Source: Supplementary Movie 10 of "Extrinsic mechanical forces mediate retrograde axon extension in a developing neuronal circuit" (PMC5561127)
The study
The authors film living zebrafish embryos between the 12- and 24-somite stages, while the olfactory placode, a cluster of sensory neurons beside the brain, takes shape. They track cells and disturb the cytoskeleton to study how cell bodies move and how axons form.

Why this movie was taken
It is part of the description of actin and protrusions in placode cells. Cells from a donor embryo expressing Utrophin-GFP (actin probe, green) and mbCherry (membranes, magenta) were transplanted into an unlabelled wild-type host, so only some cells are visible; overlap of the two colours looks white. Anterior placode cells are filmed in the phase the authors call convergence. Dorsal view, single panel; the dashed line, by the paper's convention, is the brain surface, and the brain is labelled. In the matching figure, green arrows mark protrusions of another, more anterior cell, not of the two cells of interest. Printed clock 0 to 110 min; frame interval probably 10 min. Scale bar probably 10 µm, as in that figure.

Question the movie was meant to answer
Where is actin in these cells, and what protrusions, if any, do they make over time?

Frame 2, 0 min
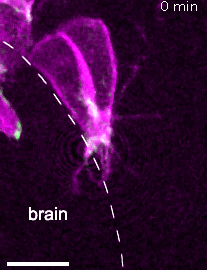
The olfactory placode is a cluster of sensory neurons that assembles against the embryonic brain. During convergence its end cells move along the brain surface toward the cluster's centre; later the cell bodies move away from the brain while their axon tips stay there, so axons lengthen behind the departing soma (PMC11666240). The experiment asks whether anterior cells carry the actin and protrusions expected of cells crawling under their own power. mbCherry outlines the donor cells and Utrophin-GFP reports their filamentous actin; unlabelled host cells, probably filling the dark surroundings, stay invisible.

Two neighbouring placode cells are already polarised along the brain surface. Their broad bodies share a long contact, bright in mbCherry probably because two membranes lie together, and both taper posteriorly, the way anterior cells must travel to converge, to one spot where they touch the brain. F-actin is concentrated in these narrow ends and the adjoining part of the contact, while the rounded anterior rear carries little Utrophin-GFP. Thin processes several micrometres long extend beyond the tapered ends, some overlapping the brain side of the boundary, and fainter filopodium-like threads lie lateral to them. One frame cannot assign every process to a cell, since another labelled cell may contribute, nor show whether the actin-rich ends are pulling, adhering or beginning axons. A labelled cell on the brain side also has an actin-rich tip.

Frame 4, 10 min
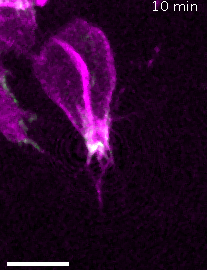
The two placode cells remodel their tapered posterior ends within ten minutes while their bodies barely move. F-actin is now most concentrated at the very tip of the shared taper, and the bright Utrophin-GFP patch higher along their contact has faded. Filaments have probably disassembled there and assembled at the tip, although a slight change in focal plane could also dim the patch. The contact itself persists, so the cells remain closely apposed.

The bent process and its neighbours have given way to short spikes and one thin, straight process running about 6 µm roughly along the brain surface. It carries mbCherry but little detectable Utrophin-GFP, and its owner remains uncertain. The lateral threads have mostly faded, as expected of short-lived filopodia. Protrusions thus turn over faster than the cell bodies travel, so their presence alone does not show that they pull the cells.

The brain-side cell has replaced its blunt, actin-capped tip with several actin-rich projections, showing that active protrusion is not confined to the placode pair.

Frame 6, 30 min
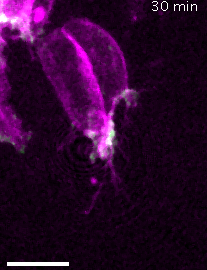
The lateral cell of the pair is reshaping its cortex: its outer flank draws in near the tapered posterior end, leaving a thin neck under a rounded body. At the shoulder above it, a small actin-containing bump by 20 min has become a hooked protrusion about 2 µm long at 30 min, apparently continuous with this cell's outline. Utrophin-GFP lines both hook and neck, so local actin assembly probably pushes the membrane out; contraction could narrow the neck, but no myosin is shown. The partner keeps a broad lower body with a smaller actin patch at its end.

The single actin-poor process gave way to two by 20 min, one about 12 µm long and one about 7 µm with a membrane-rich bead on its shaft. By 30 min the longer one has shortened or left focus. The other keeps its tip in place while the stretch linking it to the cells disappears, which suits thinning or loss of focus better than retraction; a bead, probably the same one, now lies isolated beside it. The actin-rich ends and the bodies have both shifted about 2 µm laterally since 10 min, with no posterior advance, so the ends are not visibly fixed while the bodies move. These protrusions, pointing in several directions, do not yet reveal traction.

The brain-side cell meanwhile pulls its tip back by about 3 µm.

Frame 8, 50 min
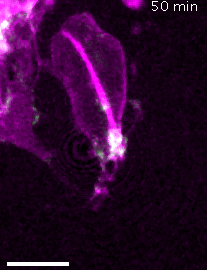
The pair gathers its scattered F-actin into one compact focus at the posterior end of their contact. It appears by 40 min and persists at 50 min, about 1 µm from its earlier position. A small actin patch remains higher along the contact. Adhesion or contraction could concentrate filaments here, but neither is measured. Meanwhile the partner narrows, the contact straightens, and the lateral cell's rear bulges slightly outward, so the bodies change shape more than they travel.

The lateral cell's neck fills out by 50 min and its flank runs smoothly into the focus. The hook shrinks to a faint separate arc, so it was transient or belonged to another cell. Beyond the focus, the branched threads of 40 min give way to a short process that reaches a small membrane-rich swelling. This swelling is probably the isolated bead of 30 and 40 min, now about 2 µm further posterior. It had no detectable Utrophin-GFP then and carries a little at 50 min, so some F-actin may have entered it; whether it is an early axon tip remains open.

The neighbouring labelled cell re-extends its tip by roughly 2-3 µm per ten minutes, passing the position it had reached before pulling back, and at 50 min this tip is tapered and actin-poor, with F-actin on its flank instead.

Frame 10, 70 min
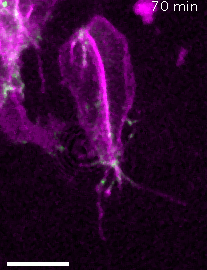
The pair disperses its compact F-actin focus and then sends long, thin processes from its tapered ends. By 60 min Utrophin-GFP has spread across the partner's broadened base; by 70 min that base has narrowed again and a smaller actin node sits at the shared tip, about 3-4 µm posterior to the former focus. Filaments were probably redistributed or partly disassembled, then reused to build protrusions.

From this node, two processes of roughly 12-13 µm reach out, one posteriorly along the brain surface and one laterally, away from the brain; a shorter one, about 5 µm, points medially toward the neighbouring labelled cell. F-actin marks their bases, while the distal shafts show only mbCherry, perhaps because weak Utrophin-GFP is cut to black in this display. Such divergent directions suit exploration or anchorage better than a single pulling front, but traction is not measured. The bodies tilt and their contact lengthens, without clear travel.

New actin-containing strands at the partner's rear could be its own or an overlapping cell's. Actin-rich specks reappearing beside the lateral flank strengthen the possibility that the earlier hook belonged to another cell.

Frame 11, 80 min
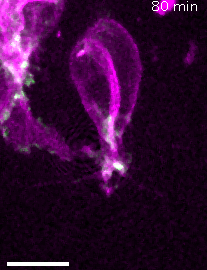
The pair exchanges its processes: both 12 µm shafts have withdrawn or left focus within ten minutes, while a new, faint thread about 11 µm long runs medially from the tip toward and beneath the neighbouring labelled cell. Only a weak remnant marks the direction of the lateral shaft. The new thread carries a speck of Utrophin-GFP partway along, and could belong to the pair or to the neighbour, since it spans the gap between them. Short, membrane-rich stubs and a very bright Utrophin-GFP focus remain at the tip. Retraction probably returned some actin and membrane to the base, though loss of focus could hide the shafts.

F-actin also lines the lower contact, where the cells taper into a narrower shared neck, so it forms two patches rather than one gathered focus. Contraction or adhesion may draw this neck in, but neither is measured. The bodies swing about 1-2 µm laterally while the tip moves less than 1 µm, as expected of an anchored end, yet they do not retreat from it. Their contact broadens, probably because it tilts.

The rear strands shrink to one short fragment. The neighbour advances about 2 µm, with F-actin specks along its flanks.

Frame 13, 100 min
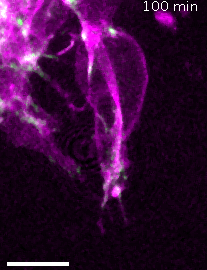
The pair sends processes out again, this time in one general direction, posteriorly along the brain surface. F-actin leaves the tip focus: by 90 min it lies along the lateral cell's neck and base, and by 100 min it runs down the lower contact into short spikes. Beyond these, two fine processes reach about 5 µm further, with Utrophin-GFP near their bases. The membrane-rich swelling at the tip brightens in Utrophin-GFP and becomes the pair's strongest F-actin spot, so filaments have probably accumulated there. It slides about 1 µm laterally with the pair, while the lateral body shifts roughly 1-2 µm posteriorly and laterally. That could be pulling, but the neighbour also advances 3-4 µm, so shared tissue movement would explain it too.

A third labelled cell wedges in behind the pair and extends a tapered, actin-rich process along the partner. It thickens from the strand seen at 90 min, so the earlier rear strands probably belonged to this overlapping cell. The adjacent labelled group also extends a thin, roughly 10 µm process that appears to reach the partner's flank, perhaps exploring it.

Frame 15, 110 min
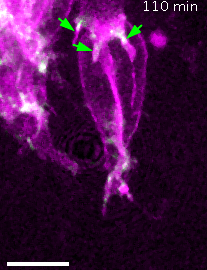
The third, more anterior cell, rather than the pair, makes the most striking protrusions, branching over the pair's rear. The authors mark three of them. The taper seen at 100 min is now blunter and about 2-3 µm shorter, a new thin one curves beside the partner's flank, and a thicker, actin-rich arm runs about 5 µm along the lateral cell. Utrophin-GFP marks their bases or shafts, so actin assembly probably drives them. A fine membrane line beyond the arm could be its extension or an edge of the lateral cell.

The pair's own F-actin stays at the tapered posterior ends and lower contact, where a narrower shared neck splits into two short, actin-containing processes. The fine posterior threads have retracted or left focus, but a faint membrane thread continues about 5 µm laterally from the lateral process. The swelling, still containing some F-actin, shifts laterally about 1 µm. The bodies barely travel, so renewed protrusion again brings no clear forward pull. These necks could precede axons, but that is unproven.

The neighbour thins and its advance stops; the long process reaching the partner's flank is gone, suggesting transient exploration.

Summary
Placode neurons assemble against the brain: end cells first converge along its surface, then bodies leave anchored axon tips (PMC11666240). Here two adjoining anterior neurons stay polarised along the brain surface for 110 min, keeping a long contact and concentrating F-actin toward a shared taper that touches the brain and points posteriorly, the direction of convergence. Processes change between most ten-minute frames and point posteriorly, laterally or medially; the longest reach about 12 µm at 20 min and 12-13 µm at 70 min, and a thread of about 11 µm, of uncertain owner, spans toward a neighbouring cell at 80 min. An actin-rich hook beside the lateral cell at 30 min soon fades. F-actin gathers into a compact focus (40-50 min), spreads into a small node and process bases (70 min), then forms two patches (80 min) and runs down the lower contact into spikes (100 min). A membrane-rich swelling lies beyond the taper from 30 to 110 min and gains F-actin at 100 min. A third, more anterior cell extends branching protrusions over the pair's rear at 100-110 min. The pair moves about 5 µm laterally and its actin-rich end lies about 4-5 µm further posterior, while its rear edge hardly advances. The cells therefore elongate and drift, without obvious crawling; shared tissue or embryo movement cannot be separated from this drift.

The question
Partly answered. F-actin location is clear in these two cells: it is enriched in the posterior, brain-touching ends and the adjoining lower contact (0, 30, 80 and 110 min), and sparse along most of the rounded anterior rear. The cells also make protrusions, mainly thin, transient processes from those ends (0, 20, 70 and 110 min), with no persistent broad leading edge. The third cell's three marked protrusions carry actin at their bases or shafts (110 min). The polarity suits cells converging posteriorly: in the authors' companion myosin movie, anterior cells travel that way behind fine processes. Overlap leaves the owners of several processes uncertain, and ten-minute sampling in what may be one plane can miss short-lived ones. This movie does not show whether any protrusion pulls, adheres or becomes an axon.

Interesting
1. One membrane-rich swelling outlasts the processes around it. From 50 to 110 min it keeps its anteroposterior position within about 1 µm while sliding roughly 4 µm laterally with the pair, and it gains Utrophin-GFP at 100 min. It could be an adhesion site, an early axon tip or cell debris carried along. Its persistence is clear, its identity a guess. Marking adhesion proteins or an axonal marker, and cutting it off by laser while watching the bodies, would test this.

2. The longest processes carry mbCherry but no detectable Utrophin-GFP distally (20 and 70 min). They could be microtubule-supported axon precursors, retraction fibres or filopodia with too little actin to detect. The pattern is fairly clear, but the display cuts weak Utrophin-GFP to black, so actin's absence is not shown. Raw images, microtubule tips and an axonal marker, followed until axons form, would distinguish these.

3. The two neurons keep a shared contact and taper while lengthening. Adhesion might make them share an anchor, or neighbours might stretch them together. Persistence is clear, the cause a guess. Cutting the taper or contact by laser and measuring recoil, or reducing cadherin in one cell, would test this; lineage tracing would show whether they are sisters.

